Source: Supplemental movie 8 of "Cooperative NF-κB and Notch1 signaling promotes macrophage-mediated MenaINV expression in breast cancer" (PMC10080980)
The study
The authors ask how contact with macrophages changes expression of MenaINV, an isoform of an actin regulatory protein, in breast cancer cells, and test the parts played by the NF-κB and Notch1 signalling pathways.

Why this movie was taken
It is one of a set comparing control, TNFα alone, Jagged1 alone and both together. It shows one representative 6DT1 mouse breast cancer cell stably expressing GFP-p65 (green), an NF-κB transcription factor used as a live reporter: it is held in the cytosol when the pathway is inactive and is found in the nucleus when it is active. TNFα activates NF-κB; Jagged1 is a Notch1 ligand. Cells were serum starved overnight. One image was taken before treatment (time 0), then 10 ng/ml TNFα was added; after 10 min of imaging it was washed out and replaced with medium containing 80 µM Jagged1 (printed as "80 μm"). Single-panel widefield epifluorescence, 40× objective, about one frame every 2.5 min for 240 min. No clock or scale bar is visible in the frames seen.

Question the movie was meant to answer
Where in the cell is GFP-p65 over the four hours under this combined treatment, and does its distribution change with time?

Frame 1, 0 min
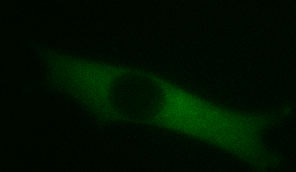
This breast cancer cell is holding its NF-κB pathway at rest. GFP-p65 fills the cytosol of the elongated, spindle-shaped cell and is nearly absent from the oval nucleus, which stands out as a dark disc even though widefield imaging adds blur from cytosol above and below it. The stronger signal on one side of the nucleus probably reflects a thicker cell body there rather than local activation.

In other cells, IκB proteins bind p65 dimers, mask their nuclear import signal and help export any that slip into the nucleus, so a dark nucleus is a balance strongly favouring the cytosol. Serum starvation probably helps keep that baseline low. TNFα binding to its receptor normally activates the IKK kinase, which marks IκBα for destruction; freed p65 then enters the nucleus within minutes to tens of minutes. One of its target genes encodes new IκBα, which pulls p65 back out, so a short pulse usually gives a transient response.

Here the cell is about to receive 10 minutes of TNFα, then Jagged1, which can engage Notch1. The test is whether p65 enters the nucleus, and whether it stays, leaves or returns once TNFα is gone. GFP-p65 reports location only, not Notch activity or transcription.

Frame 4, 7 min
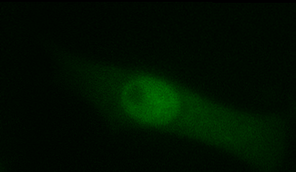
TNFα has switched on NF-κB in this cell, and p65 has moved from the cytosol into the nucleus. The nucleus is still dark at 2 min, a lag that fits the time needed for receptor complexes to activate IKK and for IκBα to be destroyed. By 5 min p65 is almost level across the nuclear boundary; by 7 min the nucleus is the brightest part of the cell.

The cytosol dims as the nucleus fills, so existing p65 is relocating; new synthesis would be too slow and would not drain the cytosol. Accumulation beyond equality points to importin-driven entry plus retention, probably through DNA binding, since GFP-p65 is too large to diffuse in freely. The round spot it avoids is probably a nucleolus.

This is quick for the pathway, suggesting efficient IκBα loss. On the stated schedule Jagged1 has not yet been added, so TNFα alone explains this entry.

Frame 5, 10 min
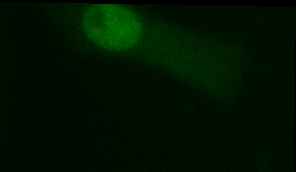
P65 is still moving into the nucleus at the end of the TNFα pulse. The cytosol around the nucleus and along the broad process has dimmed further while the nucleus stays bright, so the boundary between them is sharper than at 7 min. Import therefore still outpaces export, which probably means most IκBα has been destroyed and little new inhibitor has been made to pull p65 back out. The presumed nucleolus still holds less p65 than the surrounding nucleoplasm.

The cell has not crawled: its nucleus and process moved together with their shape kept, as expected if the dish shifted during the medium change, and a small focus change could add to the contrast.

If this is the exchange, Jagged1 has had almost no time to act, so this state is still best credited to TNFα. Receptor complexes already formed may keep IKK active for a while after washout, so p65 need not leave at once.

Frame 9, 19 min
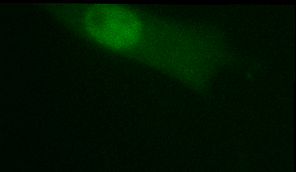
NF-κB stays on in this cell after the scheduled TNFα washout: the nucleus remains by far the brightest compartment at 19 min, with the presumed nucleolus still excluded. The steep rise has ended, though, and nuclear p65 holds roughly level, so import and export are probably close to balance. IKK already activated by the pulse could sustain this for some minutes, so Jagged1 is not needed to explain it.

The cytosol has brightened modestly on both sides of the nucleus. Early export by newly made IκBα is possible, but the nucleus shows no clear matching loss. The cell is also pulling in its broad process, whose far end withdraws toward the nucleus while the nucleus barely moves. Shortening would thicken the process and brighten it in widefield without p65 leaving the nucleus.

Actomyosin contraction and loss of adhesion at the tip probably drive this withdrawal; TNFα, the medium exchange or ordinary motility could each be the trigger.

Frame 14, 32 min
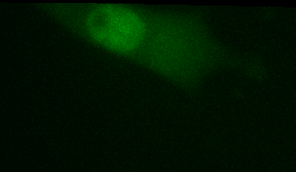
NF-κB remains on about 20 minutes after the scheduled washout, but p65 is less steeply concentrated in the nucleus. The nucleus is still the brightest compartment and holds roughly its earlier level (a dip at 29 min recovers by 32 min), while the cytosol beside it has gradually brightened. Newly made IκBα could be starting to return p65 to the cytosol, since in other cells this feedback appears at about this time. Without a clear, lasting nuclear loss, export is still unproven.

The shape change offers another explanation. The broad process keeps shortening slowly toward the nucleus, which probably thickens the cell body and puts more cytosolic p65 in the widefield light path. Beyond its withdrawing edge, a faint strand now ends in a small swelling, probably a still-attached remnant of the retracting tip, though a weak new protrusion is possible.

Jagged1 should now be present, but lingering TNFα signalling could still explain the nuclear p65.

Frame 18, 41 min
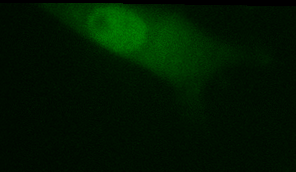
NF-κB is still active in this cell, but p65 is less steeply concentrated in the nucleus: the nuclear signal is about twice the cytosolic signal at 32 min and about one and a half times at 41 min. Nearly all of that change is on the cytosolic side. The cytosol on both sides of the nucleus brightens by a quarter or more, while the nucleus dims by only about 3%. The whole cell brightens too, so p65 leaving the nucleus cannot account for the gain. Thickening of the shortened cell body probably raises the local signal, and newly made GFP-p65 or optical drift could add to the total. A little export by newly made IκBα may be under way, but it is not yet shown, and neither is any effect of Jagged1.

The cell has also begun to extend again. From the corner of the shortened process, a small bright point appears at 34 min, then a faint, thin protrusion grows outward and fills with cytosol by 41 min, probably driven by actin assembly. The older side strand persists and its base is broader, so it now looks less like a retracting remnant and more like a second protrusion.

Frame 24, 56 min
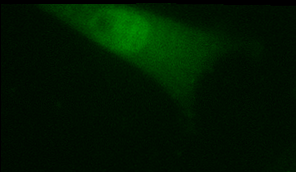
NF-κB holds at a partly reduced level in this cell. From 41 to 56 min nuclear p65 does not fall; it rises by a few per cent, while the cytosol toward the protrusions stays level and the far side brightens a little. The nucleus remains about 1.6 to 1.7 times brighter than the cytosol toward the protrusions, so import and export are probably near balance and no net exit is visible yet. By 56 min the nuclear rim beside the presumed nucleolus nearly merges with the adjoining cytosol. The cell edges sharpen as that outline softens, so a focus shift toward the dish probably contributes. IKK left active by the TNFα pulse, or early Jagged1 signalling, could each be keeping p65 in the nucleus.

The newer protrusion fills and broadens at its base into a tapered corner, though its tip advances little. The margin between it and the fainter side strand becomes a smooth inward curve, as expected where contractile actin pulls on an edge held by adhesions at two points.

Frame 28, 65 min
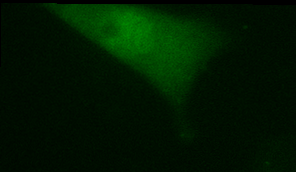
P65 is still mainly nuclear, and only the first sign of an exit appears at the end of this interval. The nucleus is at its brightest since TNFα at about 58 min, then dims by roughly 7% by 65 min. The cytosol toward the protrusions gains little and the far side somewhat more, so the nuclear edge becomes a shallow step. The nucleus is still about one and a half times brighter than the cytosol toward the protrusions, closer to an even split than to the early threefold peak, mostly because the cytosol has brightened. Export by resynthesised IκBα may be gaining the advantage, but so small a loss could also reflect focus. About 55 minutes of scheduled Jagged1 has neither raised nor clearly lowered nuclear p65.

The cell is also choosing between its two protrusions. The side strand and its swollen end fade by 61 min, leaving a blunt corner, probably because its adhesions failed and it withdrew. The other protrusion advances a little and becomes a thin neck with a small spread tip, probably a new adhesion site. The nucleus begins to shift toward that protrusion. Cytosol drawn back from the strand may add modestly to the brightening beside the nucleus.

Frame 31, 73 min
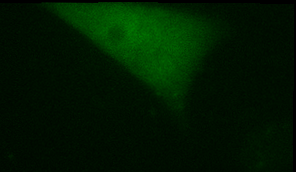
P65 now leaves the nucleus clearly for the first time. Nuclear signal falls by about a sixth from 65 to 73 min, mostly between 68 and 70 min, while the cytosol on the far side of the nucleus gains and the side toward the protrusion holds. p65 ends nearly even between nucleus and cytosol, close to the balance last seen at about 5 min but reached this time on the way down. Paired loss and gain make net export likely, probably through resynthesised IκBα, although a focus change may exaggerate the flattening. NF-κB is not back at rest: the presumed nucleolus still shows as a dark spot, so the nucleoplasm around it must still hold p65. About an hour of scheduled Jagged1 has not preserved the nuclear peak.

The narrow protrusion did not become a lasting anchor. Its spread tip fades by 73 min as the neck shortens into a broader wedge, so the adhesion suggested at 65 min was weak or short-lived. The nucleus keeps shifting toward the wedge while the rear of the cell stays put, so contraction is probably gathering the cell body around it. Small bright points near the wedge's end could be vesicles or membrane folds.

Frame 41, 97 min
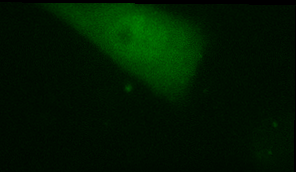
NF-κB appears to be switching back on in this cell: p65 stays nearly level across the nuclear boundary until about 85 min, then tips toward the nucleus again. By 90 min the nuclear outline reappears, and by 92 min the nucleus is plainly brighter while the cytosol toward the wedge has dimmed. This paired change suggests net import, though weaker than the first wave. At 97 min the nucleus is still brighter but its edge is softer, so focus may affect the contrast.

Renewed IKK activity, or decay of the IκBα made after the first wave, could tip the balance. In other cells, continuous TNFα drives repeated p65 pulses averaging about 100 min apart (PMC4935804), whereas brief TNF gives about an hour of nuclear p65 and no second wave (PMC6514058). Jagged1 could therefore be supporting this re-entry, but leftover TNFα or cell-made cytokines could too.

The wedge keeps shortening to a blunt end, and by 97 min the other corner has also drawn in, probably through contraction and lost adhesion. The nucleus meanwhile moves on toward the wedge and stops by about 90 min, having shifted nearly half its own length since 56 min.

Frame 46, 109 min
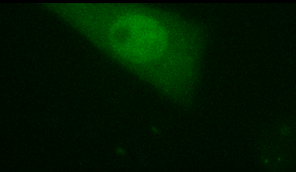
NF-κB is clearly on again in this cell. p65 re-enters the nucleus gradually from 97 to 104 min, then by 107-109 min the nucleus is a sharply bounded bright oval, again with a dark presumed nucleolus. The cytosol dims on both sides as the nucleus brightens, so existing p65 is relocating. The cell margin softens as the nuclear edge sharpens, so a focus shift toward the nucleus may exaggerate the last step, but the steady trend strengthens the 97 min reading of a real second wave.

This wave has built over roughly 20 minutes, whereas TNFα filled the nucleus within about 5 minutes of the first visible entry. Slower entry would fit weak renewed IKK activity, or gradual IκBα turnover, better than another abrupt stimulus. Jagged1-Notch1 support is plausible after nearly 100 scheduled minutes, but this cell alone cannot separate it from residual TNFα or self-made cytokines.

The wedge has stopped shortening and its faint end extends slightly, while the other corner stays blunt.

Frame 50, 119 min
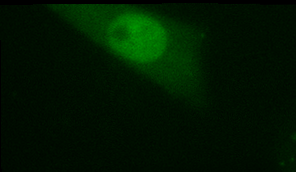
P65 is still accumulating in the nucleus, so the second NF-κB wave has strengthened rather than stalled. The nucleus brightens in small steps from 109 to 119 min while the cytosol dims on both sides, most clearly toward the wedge. The gradual, paired change makes a focus shift alone less likely than at 109 min. Import therefore still exceeds export, probably because IκBα is being lost faster than it is replaced. The presumed nucleolus stays dark, which fits p65 being held in the surrounding nucleoplasm.

The re-entry is now about 30 minutes old and has not peaked, consistent with weak, continuing input rather than a fresh pulse. Jagged1 support remains possible but unproven.

The wedge tip creeps outward and the margin between the two corners curves inward, as if adhesions again hold both ends against contraction. The cell also narrows beside the nucleus; thinning there could contribute to the cytosolic dimming, but would not brighten the nucleus. A small bright point at the blunt corner at 119 min may be a vesicle or membrane fold.

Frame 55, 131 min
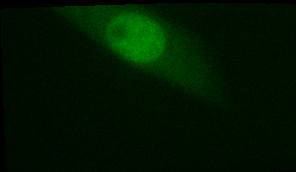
The second NF-κB wave is now levelling off at a high nuclear p65 level. The nucleus keeps brightening in small steps until about 126 min, then settles slightly lower by 131 min, and the presumed nucleolus remains dark. Nuclear signal is now close to three times the nearby cytosol, about as steep as at the end of the TNFα pulse. Import and export are probably near balance, with no sign yet of the kind of nuclear loss that ended the first wave. The cytosol dims by about a tenth; while the nucleus was still gaining this partly reflects import, and afterwards spreading and thinning of the cell may account for more of it. About two hours of scheduled Jagged1 is compatible with this persistence but does not prove its cause.

The cell is meanwhile settling on one axis. The blunt corner gives way between 121 and 124 min, and the wedge lengthens steadily away from the nucleus, restoring a tapered, spindle-like end. The margin between them loses its inward curve and becomes sloped, then gently rounded, as expected if the corner's adhesion released while actin-driven extension continued at the tip. The nucleus barely moves, so this is extension of one end rather than whole-cell migration.

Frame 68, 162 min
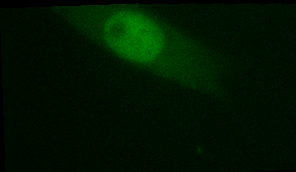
The second NF-κB wave reaches its height and then eases. The nucleus brightens a little further to a peak at about 145 min, when it is roughly three times as bright as the nearby cytosol, then dims by about an eighth by 162 min. The cytosol hardly changes during that loss. Net export is therefore possible but unproven, because p65 leaving the nucleus should have brightened the cytosol; bleaching or focus could account for a loss of this size. The presumed nucleolus remains dark, so the surrounding nucleoplasm still holds p65.

Nuclear enrichment has now lasted about 70 minutes since 92 min, whereas the first wave had flattened about 65 minutes after its early peak. Continuing low IKK activity probably keeps removing new IκBα, so import stays close to export. Persistence after about 150 scheduled minutes of Jagged1 fits Notch1 support, but residual TNFα or self-made cytokines remain alternatives.

The cell keeps its single elongated axis. Its tip lengthens only slightly before stalling, while the outer flank straightens and the end broadens, probably through actin-driven spreading there.

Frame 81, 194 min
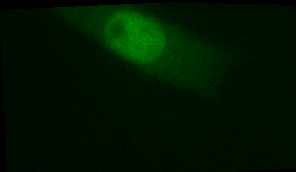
The second NF-κB wave is holding: p65 stays strongly concentrated in the nucleus from 162 to 194 min. The nucleus dips slightly to about 167 min and then recovers, with no lasting loss and no matching gain in the cytosol. The presumed nucleolus stays dark within bright nucleoplasm, so p65 is probably still retained there while import and export remain near balance.

Nuclear enrichment has now lasted about 100 minutes, well beyond the first wave. IκBα feedback is probably still operating, but continuing low IKK activity could be removing the inhibitor as fast as it is made. Jagged1-Notch1 support fits this plateau, with residual TNFα or self-made cytokines still not excluded.

The cell's broad end is reshaping again and forks into two. A second corner extends from the flank opposite the old tip by about 167 min, and reaches out as a slender protrusion around 175-182 min before it shortens and widens again. The margin between it and the old tip curves inward, as if adhesions held both ends. The old tip is also drawn out thin until about 182 min, then becomes blunt and has pulled back by 194 min, probably as adhesion and actin assembly shift between corners.

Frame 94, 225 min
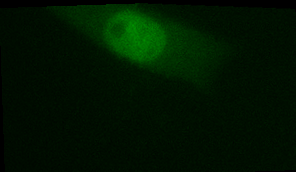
The second NF-κB wave persists to 225 min: the nucleus is still by far the brightest compartment and the presumed nucleolus still excludes p65. The nucleus holds its level through about 216 min, then looks slightly dimmer by 225 min, while the nearby cytosol gains little if anything. That is too small and late to call net export; bleaching or focus could explain it.

Nuclear enrichment has now lasted about 130 minutes, so this cell is in a sustained active state rather than repeating the first wave's rise and fall. Probably low, continuing IKK activity keeps IκBα from rebuilding enough to clear p65. After about 215 scheduled minutes of Jagged1, Notch1 support remains plausible, but residual TNFα or self-made cytokines could do the same.

The cell's broad end keeps reshaping slowly. The old tip draws back further and its flank moves toward the nucleus, while the second corner persists without clear advance, probably because contraction now outweighs actin-driven extension at the old tip.

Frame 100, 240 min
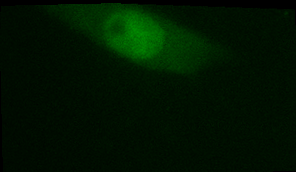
P65 is still concentrated in the nucleus as the recording ends, so the second NF-κB wave has lasted nearly 150 minutes without clearing. The nucleus roughly holds its level and the presumed nucleolus stays dark. The cytosol toward the two corners brightens slightly, mostly by 240 min, which lowers the contrast. Without a clear nuclear loss, that fits a thickening cell body better than proven export.

The thickening has a visible cause. The old tip holds as a thin, drawn-out point until 238 min, then is gone by 240 min, leaving a rounded margin while the second corner remains. So fast a withdrawal, after slow retraction, suggests its last adhesion failed under actomyosin tension and its cytosol recoiled toward the nucleus.

Over four hours, p65 entered quickly with TNFα, drifted back to near-even, then re-entered slowly and stayed. Jagged1-Notch1 support fits that late persistence, but only the comparison with TNFα alone, across many cells, could show it.

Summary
In resting cells, IκB keeps NF-κB p65 in the cytosol. TNFα activates IKK, IκBα is destroyed and p65 enters the nucleus, where it induces new IκBα that can send it back out. This movie shows only p65's location; those steps are inferred from other work.

At 0 min the nucleus is dark. After TNFα, p65 is nearly level across the nuclear boundary by 5 min and concentrated in the nucleus by 7 min, with no change in the cell's total signal, so existing p65 relocates. Nuclear p65 then holds beyond the scheduled washout, until about 65 min, while the cytosol slowly brightens. The nucleus loses about a fifth of its signal between 65 and 75 min, and nucleus and cytosol are almost even at 73-85 min. From about 87 min p65 re-enters over roughly 40 minutes, levels off near 130 min, peaks at about 145 min and remains nuclear to 240 min, with slightly lower contrast at the end. Meanwhile the cell withdraws its broad process, forms and loses protrusions, and moves its nucleus nearly half a nuclear length toward the wedge. It elongates again from about 124 min, forks at its broad end and finally retracts a tip, probably through shifting adhesion and actomyosin tension.

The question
GFP-p65 starts in the cytosol, moves into the nucleus within 5-7 min, returns to a near-even split around 73 min, then becomes nuclear again from about 90 min and stays so to 240 min. Its distribution therefore changes in two waves and never returns to its resting state. The movie answers this clearly for this cell: 0, 32, 73, 131 and 240 min show the main states. The depth of the 73 min trough is less certain, because focus and cell thickness affect widefield contrast. Whether Jagged1 causes the late persistence is not answered by this cell. The companion 6DT1 movies point that way. With TNFα alone, p65 rises only to near-even by about 30-35 min, is back in the cytosol by about 140 min and drifts up only slightly near the end. With Jagged1 alone, it stays cytosolic for over 100 min, then becomes strongly nuclear after about 170 min. The control keeps a cytosolic majority throughout. These are single representative cells, so the effect still has to be counted across many.

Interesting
1. The second wave builds more slowly and lasts longer than the first, and it resembles the late, slow entry in the Jagged1-alone cell. Brief TNF usually gives about an hour of nuclear p65 without a second wave (PMC6514058), so a continuing input is likely: Jagged1-Notch1, residual TNFα or self-made cytokines. I am confident of the timing but not the cause. Adding a Notch or IKK inhibitor, or a TNFα-neutralising antibody, at 75 min would separate these.

2. The cell's total signal rises by about half from 0 to 73 min, then falls back toward its starting level as the second wave builds. Movement between compartments should not change the total, so much of the early fall in nuclear contrast comes from a brighter cytosol. New GFP-p65, cell thickness, focus or lamp drift could each contribute; a second, inert fluorescent protein in the same cell would separate them.

3. p65 is most evenly spread when the cell is compact and wedge-shaped (73 min), and strongly nuclear when it is elongated (131 min). Shape and the actin network are linked to p65 entry in other cancer cells (PMC11524587), but thickness may mimic cytosolic return. The link here is weak: the cell is elongated at rest, and p65 stays nuclear through the 240 min retraction. Confocal imaging with nuclear and volume markers, on micropatterned cells, would test it.

